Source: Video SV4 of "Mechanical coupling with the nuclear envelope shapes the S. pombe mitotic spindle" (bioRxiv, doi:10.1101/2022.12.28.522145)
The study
The authors use laser ablation in live mitotic Schizosaccharomyces pombe, which divides inside an intact nuclear envelope, to ask how the spindle and the nuclear envelope act on each other mechanically. Some cells are treated with cerulenin, a fatty acid synthesis inhibitor used here to alter the nuclear envelope.

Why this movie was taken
It belongs to the experiments in which spindles that looked curved were chosen in cerulenin-treated cells (0.3-1 mM, 1-4 h) and cut with a pulsed laser. Cells express GFP-Atb2 (tubulin), which marks spindle microtubules; the envelope itself is not labelled. Single panel, one channel, spinning disk confocal, shown with inverted contrast (GFP signal dark on a light background). Frames are 3.5 s apart; the clock is min:sec, apparently relative to ablation, and runs from -00:17 to 03:16. The two black arrowheads in the first frame presumably mark the targeted site. Scale bar probably 2 µm, as in the matching figure. About 22 °C.

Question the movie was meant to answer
What happens to the shape, length and position of the spindle pieces after the cut, and over what time?

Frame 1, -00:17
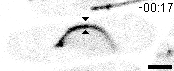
The spindle of this fission yeast cell is bowed into a deep arch, probably because it is elongating inside an envelope that resists it. In closed mitosis, microtubules from two spindle pole bodies embedded in the nuclear envelope overlap at a midzone, where kinesin-5 and kinesin-6 motors and the crosslinker Ase1 normally slide and hold them, pushing the poles apart. The nucleus must gain membrane area to stretch with them; cerulenin limits fatty acid supply, so the unlabelled envelope may load the spindle in compression until the bundle buckles.

GFP-Atb2 shows one continuous bundle, its poles about 5 µm apart if the bar is 2 µm, along an arc nearer 7 µm; that length suggests anaphase. Fainter signal under the arch exceeds that in the cytoplasm, consistent with free tubulin in the nucleoplasm. One end is dense and the other fades, perhaps because it dips out of focus. A bundle in the neighbouring cell is nearly straight, so bending is not universal here.

The cut is aimed near the crown. If the arch stores elastic compression, the fragments should straighten and their poles may be pushed inward; if the curvature is built in or held by attachments along the bundle, the pieces should stay curved.

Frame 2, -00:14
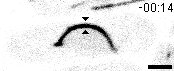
The spindle is still intact and holds its arch, so over these 3.5 s the forces bending it, or whatever fixes its curvature, stay close to balanced. GFP-Atb2 traces the same curve with its ends still about 5 µm apart. Anaphase elongation in fission yeast is typically on the order of 1 µm per minute or less, so little growth would show in one interval.

The far limb, faint before, is now nearly as dense as the rest down to its tip. New polymer filling that whole limb without changing its path is unlikely; the bundle has more probably come into focus, since the neighbour's bundle does not darken with it. This supports the earlier guess that the limb dipped out of the plane, and shows that the bundle runs unbroken between both ends before the cut. A short stub juts outward from the denser end, perhaps a tilted pole or a few astral microtubules.

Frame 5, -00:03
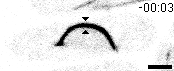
The spindle keeps its arch through the last frame before the cut, so whatever bends it is balanced over about 10 s, slow compared with how fast a cut microtubule bundle could spring back. GFP-Atb2 runs unbroken between ends still about 5 µm apart, and the crown stays between the arrowheads. Any elongation is too small to see here. This baseline means a sudden change in the next frames can be credited to the laser.

The far limb is now dense to its tip and looks somewhat thicker, while its path hardly changes; that favours the bundle settling into focus over new microtubule growth.

In the neighbouring cell, one thin bundle fades while a second, at a different angle, becomes clearer. These are more likely interphase microtubule bundles than a spindle, so the earlier comparison with a "nearly straight" bundle says little about whether spindle bending is universal here.

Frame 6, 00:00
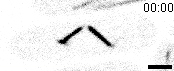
The laser has severed the spindle near its crown, and both halves have sprung straight within one 3.5 s interval. The bend was therefore mostly stored elastic strain; curvature built into the bundle, or fixed by firm attachments along it, is now unlikely. Each microtubule bundle stays coherent, without splaying, so its crosslinks probably survive away from the cut.

The poles have also moved inward, from nearly 5 to about 4.2 µm apart, as expected if the intact spindle was holding them out against an inward load. Tension in the nuclear envelope is the likely source, though the envelope is unlabelled and other inward forces remain possible.

The two GFP-Atb2 fragments total about 4.6 µm, against an arc of roughly 6.5 µm; the gap, about 0.6 µm, explains only part of this. Laser damage near the cut, plus-end loss or tilt may account for the rest. The nucleoplasmic signal under the arch, about three times the cytoplasmic level before the cut, falls to that level in the same interval. The cytoplasm gets no brighter, so laser bleaching of the nuclear tubulin pool is the simpler reading; a brief leak through the envelope, which would itself release load, is not excluded.

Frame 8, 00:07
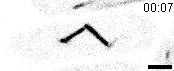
The two spindle halves are still being drawn together, and their inner ends now meet at an angle. The poles have closed by a further 0.3-0.4 µm to just under 4 µm. The gap was almost gone by 00:03 and inward movement then slowed, as expected if a load relaxes against drag or the tips begin to obstruct each other. The faster half, the one with the outward stub, slides in as a straight rod, while the other shifts less and tilts slightly.

Neither GFP-Atb2 fragment shortens appreciably, so depolymerization at the cut ends does not drive this movement; in other work, severed S. pombe spindles are also unusually stable (PMC12871194). Envelope tension could push the poles inward, but minus-end-directed motors could also pull the halves together; in other ablation work on S. pombe, dynein and Klp2 help collapse cut spindles. This movie cannot separate them. Touching ends do not yet show mechanical reconnection.

A faint filament beyond the slower half's pole is probably an astral microtubule.

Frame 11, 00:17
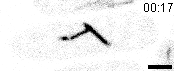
The severed halves have gone from abutting to a side-on junction, and the spindle is still collapsing. The weaker, faster half travels about 0.3-0.4 µm as a rod: its inner end slides along the partner toward the partner's pole, leaving the partner's tip overhanging by about 0.5 µm, while its outer end moves inward by a similar amount.

Movement toward the opposite pole, where minus ends are anchored, fits dynein or Klp2 hauling one half along the other, although a rod pushed by a compressing envelope could also slip this way. GFP-Atb2 thickening at the junction suggests overlap and probably crosslinking, though load-bearing is unproven.

The sliding half thins, and from 00:10 a weak-signal gap opens between its shaft and a short dense piece farther out. That piece could be the pole, left behind by its microtubules. More probably the pole travels with the shaft's outer end, and the piece is the outward-pointing stub seen before the cut, a bundle of astral microtubules detaching from it. On that reading the poles have closed from about 3.7 to 3.3 µm since 00:07; if the piece is the pole, they have hardly moved.

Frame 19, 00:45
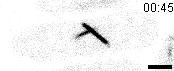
The two poles are probably still being brought together, while a fragment is left outside. The weaker shaft's outer end moves inward by about 0.5 µm, mostly by 00:28, and now lies roughly 2.7 µm from the partner's pole, against 3.3 µm at 00:17. The detached outer piece does not follow: it drifts about 0.3 µm sideways, fades, and is gone by 00:42, while GFP-Atb2 in the partner stays dense, so general bleaching cannot explain its loss.

Nucleoplasmic tubulin signal returns over the same period to roughly twice the cytoplasmic level, so the nucleus still concentrates tubulin. This region ends near the shaft's outer end and the fading piece lies beyond it. That supports a pole at the shaft's outer end, in the envelope, and a depolymerizing astral fragment in the cytoplasm.

The junction creeps about a further 0.2 µm toward the partner's pole, and its thickening resolves into a more even rod, which suggests that inner microtubules align along the partner. The shaft shortens from about 1.7 to 1.3 µm between outer end and junction. A nucleus rounding up around the halves and motors at the junction could each move the pole inward. The partner stays near 2.8 µm long, and the halves have not rebuilt an end-to-end bipolar spindle.

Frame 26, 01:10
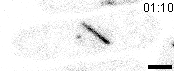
The weaker half-spindle has now collapsed, probably by depolymerizing from its inner end. Its shaft still reaches the partner at 00:56, but has thinned at the junction and shortened by 00:59; by 01:03 only a spot remains at the nearly stationary outer end. Losing about 1 µm in 7-10 s fits microtubule shrinkage after catastrophe, though tilt could contribute. The spot almost vanishes at 01:06 and returns, so focus also fluctuates.

Shrinkage toward a persistent spot suggests that minus ends remain anchored at a pole there, about 2.6 µm from the partner's pole. The spot lies at the edge of the nucleoplasmic tubulin signal, where a pole embedded in the envelope should be. The nucleus has therefore probably drawn in from the span the arch once filled.

The partner remains about 2.8 µm long, but it dims sharply at 01:10, most on the cut side, while its pole end stays densest. Plus-end loss of some microtubules could explain this gradient. Different bundles come into view in neighbouring cells in the same frame, so a focal shift probably contributes. No bipolar spindle is re-forming.

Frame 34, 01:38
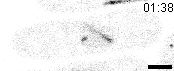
The surviving half-spindle is now losing signal too, probably by losing microtubules rather than by shrinking as a unit. GFP-Atb2 thins along the whole partner by 01:20, then fades most on the cut side; by 01:38 only the last 1 µm or so next to its pole is dense, with a faint trail running almost to the old tip. That gradient fits plus ends shrinking at different times toward minus ends still anchored at the pole. Part of the fall up to 01:20 is probably focal, because a neighbour's bundle fades with it; that bundle brightens again by 01:38 while the partner's cut side goes on dimming, which argues for real loss there.

The other half's spot stays weak until 01:27, then becomes a dense stub about 0.5 µm long by 01:34. If it is a pole, as suggested earlier, it may be nucleating again, perhaps using tubulin freed by the partner, although refocusing could look the same.

The spot has drifted about 0.4 µm inward and now lies about 2.3 µm from the partner's pole, down from 2.6 µm, so the poles are still creeping together. No continuous bundle links them, so there is still no bipolar spindle.

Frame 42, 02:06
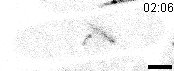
The weaker half's remnant is now carrying more microtubule polymer and reorienting. The compact stub of 01:38 resolves into a dense spot with a fainter tail by 01:48, and by 02:06 the two together span about 1 µm. The tail is probably regrowth, though some may be microtubules tilting into focus. The spot faces the partner and the tail points away from it, a layout that recurs. If the spot is the pole, the tail is probably astral microtubules on the cytoplasmic side; if the pole lies at the tail's outer tip, this is a short half-spindle swinging round. Tubulin alone cannot decide.

The partner keeps its length, with microtubules still reaching nearly the old tip about 2.7 µm away. Its pole-end GFP-Atb2 dims to a low near 01:59 and recovers only partly by 02:06, so the steep gradient of 01:38 flattens; some microtubules there have been lost or have tilted away, while others persist or have been rescued.

The spot keeps closing on the partner, from about 2.3 to 2.1 µm from its pole and from about 0.9 to 0.8 µm from its shaft, with no clear bridge. The poles are approaching without a bipolar spindle re-forming.

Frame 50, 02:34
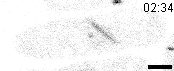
The weaker half has lost its newly seen microtubules again, while the partner has regained polymer along its length. The remnant's tail shortens by 02:09 and is gone by 02:16, leaving only the spot, which barely moves and is fainter by the end. Losing about 0.7 µm in roughly 10 s fits catastrophe, though tilting out of focus would look similar. Retraction toward a stationary spot favours the spot as the pole and the tail as short-lived microtubules nucleated there, and weakens the earlier idea of a half-spindle swinging round.

GFP-Atb2 in the partner dips around 02:23, then becomes more even by 02:34, with the cut side as dense as the pole side and the bundle about 3 µm long or slightly more. Rescue and regrowth of plus ends are plausible, but levelling into the focal plane could contribute. The partner also rotates a few degrees, widening its separation from the spot to roughly 0.9 µm. With no stable bridge visible, the poles remain mechanically uncoupled as far as tubulin shows.

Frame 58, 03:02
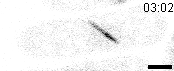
The surviving half-spindle is persisting and probably adding microtubules, while the other half's remnant drops out of view. GFP-Atb2 in the partner rises along most of its shaft up to 02:51, yet its length stays near 3 µm; extra microtubules nucleated at its pole and bundled alongside existing ones would thicken it this way. The cut-side portion then thins while the pole-side half stays dense, so the even profile at 02:34 was temporary. A gradient falling away from the pole fits microtubules of unequal length, with dynamic plus ends toward the cut.

The spot fades from 02:44 and is no longer distinguishable by 02:58. Its last microtubules may have depolymerized, perhaps freeing tubulin for the partner, but bundles in neighbouring cells dim too, so a focal shift could explain both changes. The spot has vanished and returned before, so pole loss cannot be inferred. Only one half-spindle is visible, with no sign of bipolar repair.

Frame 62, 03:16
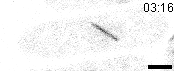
The surviving half-spindle has probably lost microtubules, leaving a thinner, more even bundle. GFP-Atb2 on the pole side drops by 03:05 and stays low, while the cut-side tip recedes gradually, taking the length from about 3 to 2.6 µm with the pole end nearly still. Plus-end shrinkage toward an anchored pole fits, although slight tilt or defocus could contribute. The gain in microtubules favoured at 02:51 was therefore not sustained. The bundle stays straight, as expected with no opposing half to compress it.

The other half's remnant does not return, so its pole cannot be located and bipolar repair is not seen. Across the movie, the cut released the bend within 3.5 s, but the poles probably went on approaching for two minutes: quickly to about 2.8 µm by 00:28, then slowly to about 2.1 µm by 02:06, while the weaker half depolymerized. The early recoil shows the intact spindle bore compression, probably from the envelope. With tubulin alone labelled, minus-end motors cannot be excluded as movers in the longer collapse.

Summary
In fission yeast's closed mitosis, a microtubule bundle joins two spindle poles inside an intact nucleus, and it can buckle if the envelope resists its elongation. From -00:17 to -00:03 this spindle held a stable arch, about 6.5-7 µm long with poles nearly 5 µm apart. By 00:00 the laser had severed it, both halves had straightened, and the poles were about 4.2 µm apart. By 00:07 the cut ends met with poles just under 4 µm apart. The weaker half then slid side-on along its partner, shedding a piece at its outer end that was probably astral microtubules, and its pole probably kept moving in: about 3.3 µm from the other pole at 00:17, 2.8 at 00:28 and 2.1 at 02:06.

Microtubule turnover ran alongside. The shed piece was gone by 00:42. The weaker half shrank to a spot by 01:03, probably its pole, then apparently regrew and lost a tail between 01:34 and 02:16. The spot was lost from view by 02:58. The partner dimmed and partly recovered but stayed straight, ending near 2.6 µm at 03:16. No bipolar spindle re-formed.

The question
The movie answers the question partly. Shape is clear: comparing -00:03 with 00:00, both halves straighten within one 3.5 s interval, so the bend was mainly elastic strain under load. Position has two phases: a fast inward step by 00:07, slowing to about 00:28, then a creep to about 02:06. This rests on reading the shaft's outer end, and later the spot, as the pole. Length is less certain: fragments total about 4.6 µm at 00:00, short of the original arc. Over the next three minutes one half disappears from view while the other stays roughly 2.5-3 µm, and focus changes blur these values. The recoil shows the spindle bore compression. Without an envelope or pole marker, this movie cannot show that the envelope supplied it. Two companion movies help. In one, a laser hit at the nuclear edge drains the nuclear signal over about 7 s and a bowed, uncut spindle straightens, which supports a load from the nucleus. In another, a straight spindle is cut and its halves also slide together, so collapse alone does not prove compression.

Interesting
First, the halves differ in fate: one collapses while its partner persists. The cut may have left them with unequal crosslinking or pole anchorage, or one pole may have left focus. Confidence is moderate for the asymmetry and low for the cause. Repeated cuts in cells with labelled poles and Ase1, imaged in z-stacks, would test this.

Second, the weaker half slides toward its partner's pole while a piece stays outside (00:10-00:42). Motors may act on overlapping microtubules, or the nucleus may round up and push the pole in, leaving astral microtubules behind. Confidence is moderate for the sliding and for the piece being astral, low for the force. A pole marker, and repeating the cut without dynein or Klp2, would separate these.

Third, nucleoplasmic tubulin signal falls from about three times the cytoplasmic level to equal it at 00:00, then returns to about twice that level within a minute, in a smaller region between the poles. The cytoplasm does not brighten at the cut, which favours bleaching followed by re-import over a leak, and the later contrast suggests a sealed, rounder nucleus. Confidence is moderate for the drop and recovery and low for the cause. A soluble nuclear marker with an envelope label, plus a sham laser pulse beside the spindle, would tell.

